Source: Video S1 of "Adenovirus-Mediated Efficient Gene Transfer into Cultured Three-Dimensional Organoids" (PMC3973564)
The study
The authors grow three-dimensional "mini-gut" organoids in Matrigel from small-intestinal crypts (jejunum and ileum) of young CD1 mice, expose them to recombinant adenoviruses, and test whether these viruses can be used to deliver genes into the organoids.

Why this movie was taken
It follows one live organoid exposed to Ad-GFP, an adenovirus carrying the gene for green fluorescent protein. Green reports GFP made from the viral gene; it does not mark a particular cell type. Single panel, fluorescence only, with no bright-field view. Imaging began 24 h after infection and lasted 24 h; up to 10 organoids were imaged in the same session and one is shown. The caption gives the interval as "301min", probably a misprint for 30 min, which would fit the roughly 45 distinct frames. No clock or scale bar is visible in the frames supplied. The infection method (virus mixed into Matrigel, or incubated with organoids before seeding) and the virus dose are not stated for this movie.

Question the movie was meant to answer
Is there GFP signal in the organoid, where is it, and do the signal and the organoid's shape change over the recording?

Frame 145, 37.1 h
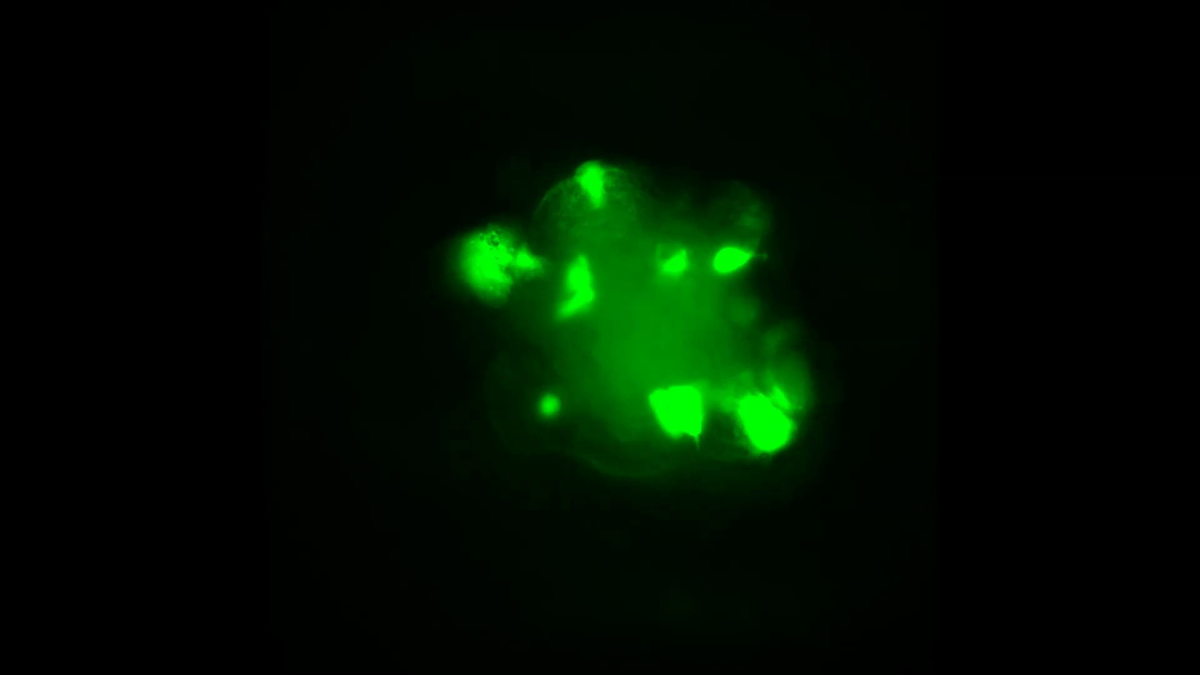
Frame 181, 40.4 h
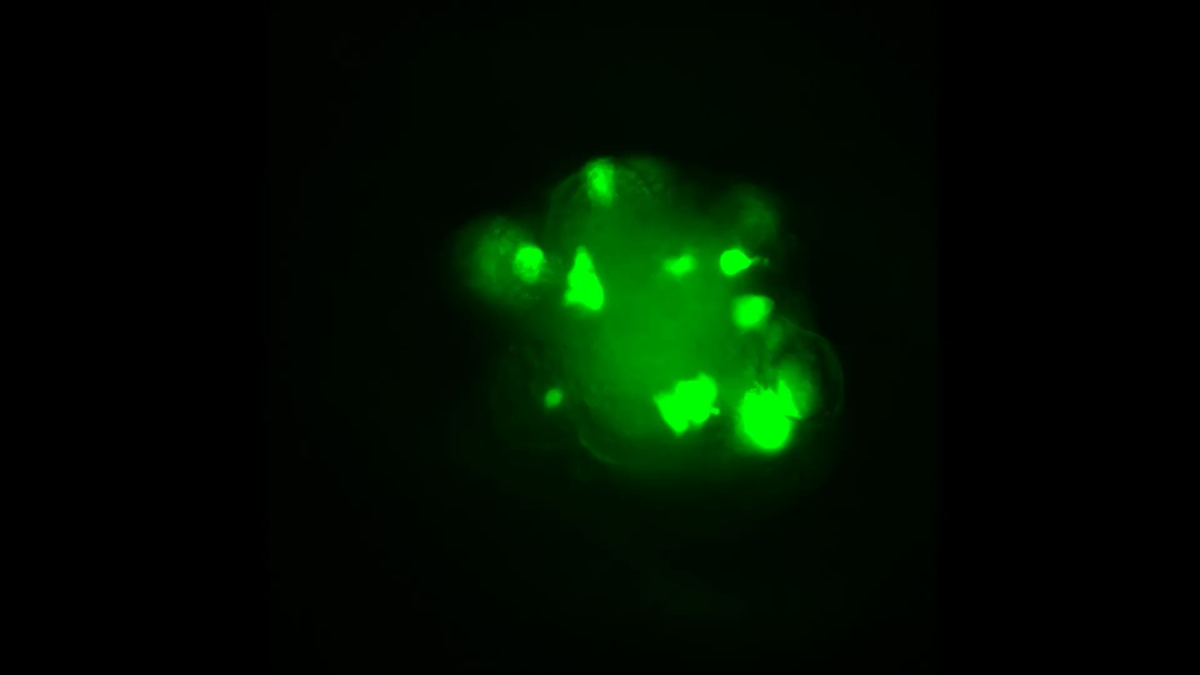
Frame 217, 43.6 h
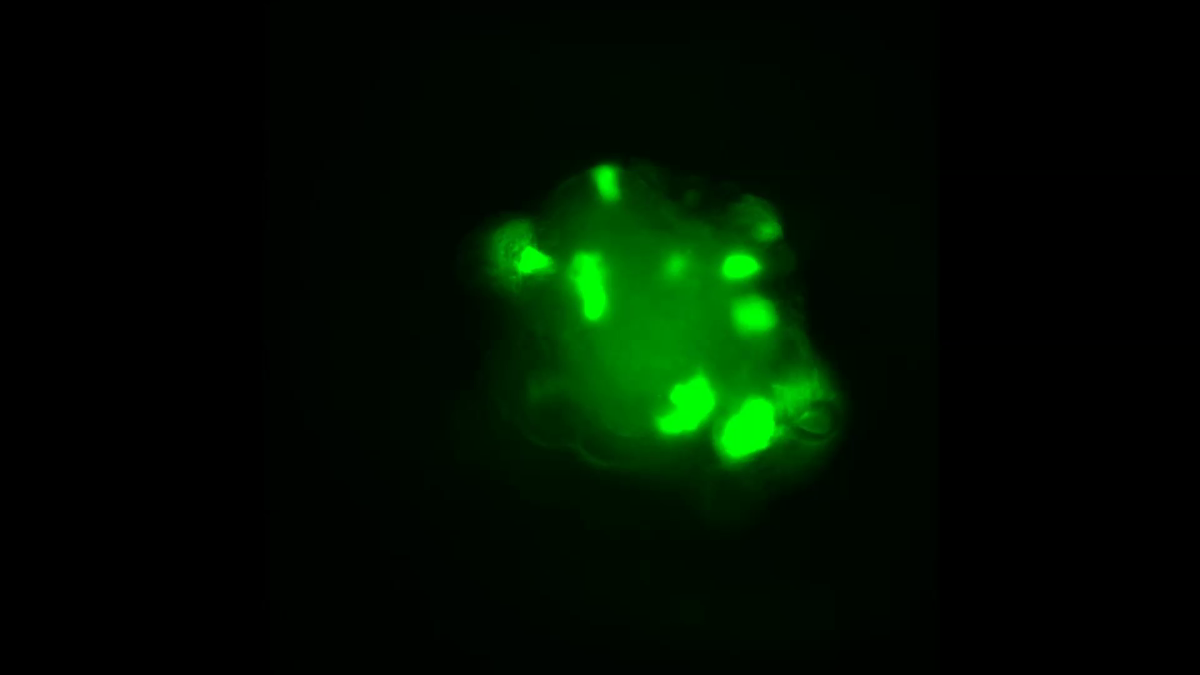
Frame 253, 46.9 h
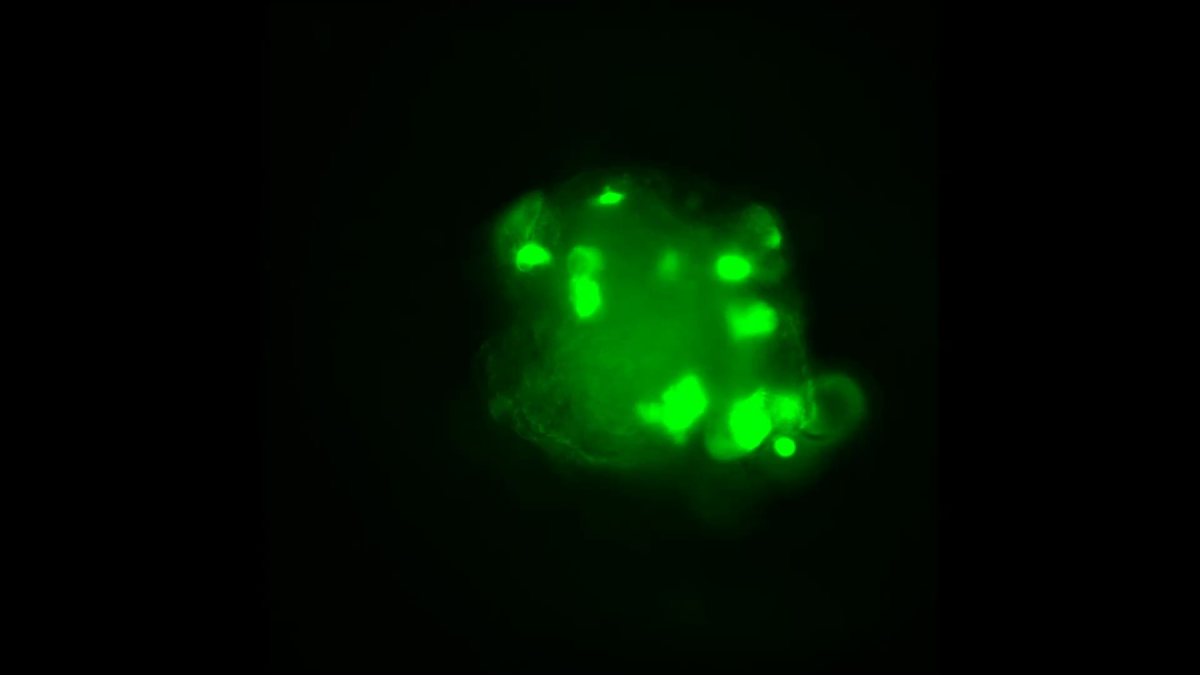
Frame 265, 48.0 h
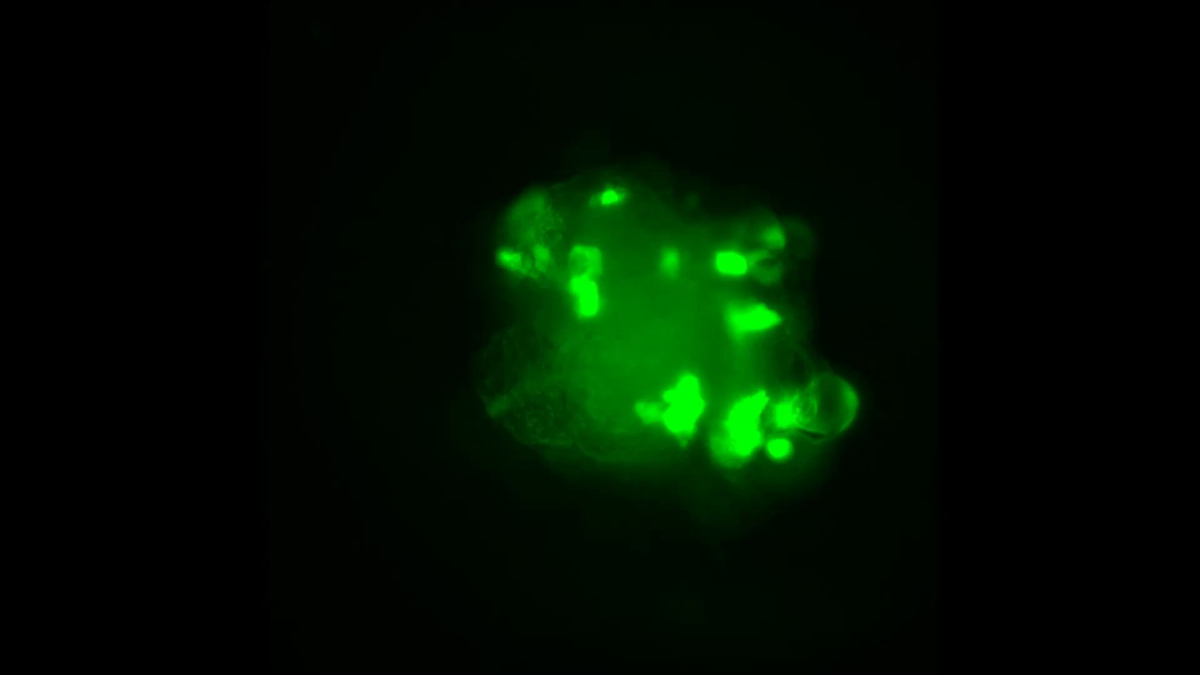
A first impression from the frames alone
Several distant parts of the epithelium reorganise within about the same hour. Seen: between about 44.5 and 46.5 h the upper-rim cell collapses, the lower-right cell necks and frees a round body, the blister bulges, the lower-left margin becomes speckled, and sharp line-like outlines appear in the left-rim body. The notes treat these separately. Inference: one organoid-wide cause, such as a change in lumen pressure, a leak in the epithelial seal, a contraction of the sheet, or accumulated stress crossing a threshold, could link them. A focus step may explain the outlines and speckle. It cannot easily make a neck and then a separate round body, because nearby bright cells keep their shape.

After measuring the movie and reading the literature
Scattered late changes, no proven organoid-wide burst
Late in the movie of a virus-treated mini-gut, one green cell crumples, another body pinches off a round piece and two parts of the lower edge move outwards, but these changes are spread over two to three hours and this single movie does not show that one event caused them.

Several needed tests cannot be run: there is one movie of one organoid, with no stacks, lumen tracer, death marker or control. The synchrony test that can be run does not support an organoid-wide burst, but it is weak.

The claim is that distant parts of an Ad-GFP-treated mouse organoid reorganise together near 45-46 h. The file has 45 distinct images, each shown six times, so an hour is about two intervals.

Three of five named events are real. The upper-rim cell is steady until step 38, then drops inwards and flattens, leaving a small fragment; its height halves by step 42. None of four other bright bodies is raised in that interval and their edges do not sharpen, so refocusing does not explain it. The lower-right body stretches a neck from step 38, and a round piece is separate by step 41. The blister grows through steps 36-41 but was visible from about step 31-33. Cell death or shedding is the ordinary reading, untested here.

Two of five are ambiguous. The lower-left margin brightens outwards and becomes speckled over six intervals, where faint haze already lay. The left-body line lies in an object whose apparent size follows focus jitter.

Onsets run from step 36 to 41, about two and a half hours. Whole-organoid change shows no late peak at four block sizes, while the same measure finds a focus shift at step 10 to 11. For the five named sites no late window beats chance when the whole movie is searched (4-step p=0.55). Evidence on the other side: the best 4-step window is indeed into steps 37-40, and would give p=0.049 if fixed beforehand; the two lower margins move out jointly, p 0.03-0.23 over eight settings. An injected burst is missed if each site's change is only its eighth largest, and the site test does not even flag the known focus shift.

One uniform inflation or contraction fits poorly: lower margins and one upper-left shoulder move out, the left flank moves in, and core haze is level. A shared cause in the lower half remains possible, about one in five.

The source paper uses the movie only to show strong expression; all its figures were opened and none shows these dynamics. Single infected cells leaving organoids are known for another virus, and extruded cells have been tracked live in intestinal organoids. The local events are ordinary in kind; their coordination is not established.

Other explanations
(a) One focal shift made the whole set: about 0.03; likely for parts. For: focus jitter is shared by 4 of 4 bodies (r 0.74-0.96), and the left-rim area follows it; the real focus step at 10>11 changed 49 of 99 blocks and doubled two bodies' edge gradients. Against: at 38>39 the controls neither sharpen nor change, and focus does not split a body.
(b) Shared mechanical cause (lumen pressure, leak, contraction, stress), at least for the lower half: about 0.2. For: joint outward move of the two lower margins (p 0.03-0.23), area +11% from step 35, or +9% from step 34 since step 35 is defocused, rim collapse and necking within that period. Against: site and boundary were chosen after seeing the movie, margins use fixed thresholds that focus and haze can shift (the focus step alone moved the left margin 16 px), directions are mixed, no whole-organoid peak, level core haze. Only a local version is left; organoid-wide is poorer.
(c) Rotation or settling exposing new margin: about 0.12 for the whole, can coexist with the best reading. For: earlier steady drift, haze already outside the margin. Against: bright bodies move little after step 36.
(d) Slow common stress from light or virus: cannot tell, no control. The paper reports toxicity above 1.0x10^6 pfu; the dose here is not stated.

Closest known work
Nearest opened: PMC10066035 (passages): Enterovirus A71-infected cells extruded singly from human colonoids; extrusion in general is said to take about 40 min and detachment another 40 min. Same: infected epithelium losing separate cells on this time scale. Differs: replicating enterovirus, human colon, fixed confocal.
PMC3973564 (source, opened): same movie, used only for GFP level.
PMC9388485 (passages): light-sheet of intestinal organoids; cells end in the lumen or basally extruded. No virus.
PMC12920202 (passages): cytokines swell mouse organoid lumens over hours with apoptotic cells accumulating. Known stimulus, measured lumen.
PMC11567556 (passages): light damage in enteroids, a reminder of the missing light control.
PMC11342180 (word search gave no match): lead only.
PMC11999871 (search result only): lumen volume and tension shape crypts; lead only.
LEFT AS NEW: only that one Ad-GFP organoid shows such local events live. Coordination would be new to the papers I opened but is not shown.

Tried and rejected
Global frame change and sharpness after registration: no late peak. Shift-tolerant block change at 32, 24, 16 and 10 px against shuffled timings or other windows: the focus step is found, the late burst is not; small events carry little weight there, and at 10 px the late steps (5-10% of blocks) are somewhat above the quiet middle of the movie. First object tracker failed for most bodies because of bad seeds; reseeded in a check. Named sites: not significant across the movie, but p=0.049 for a pre-fixed 4-step window, and low power by injection. Joint margin timing: borderline, reported as evidence against my reading. Radial margins: 5 of 12 sectors outward at the best late windows, earlier windows reach 7, including the focus step. Saturation hides interiors of the brightest bodies, so outlines were used.

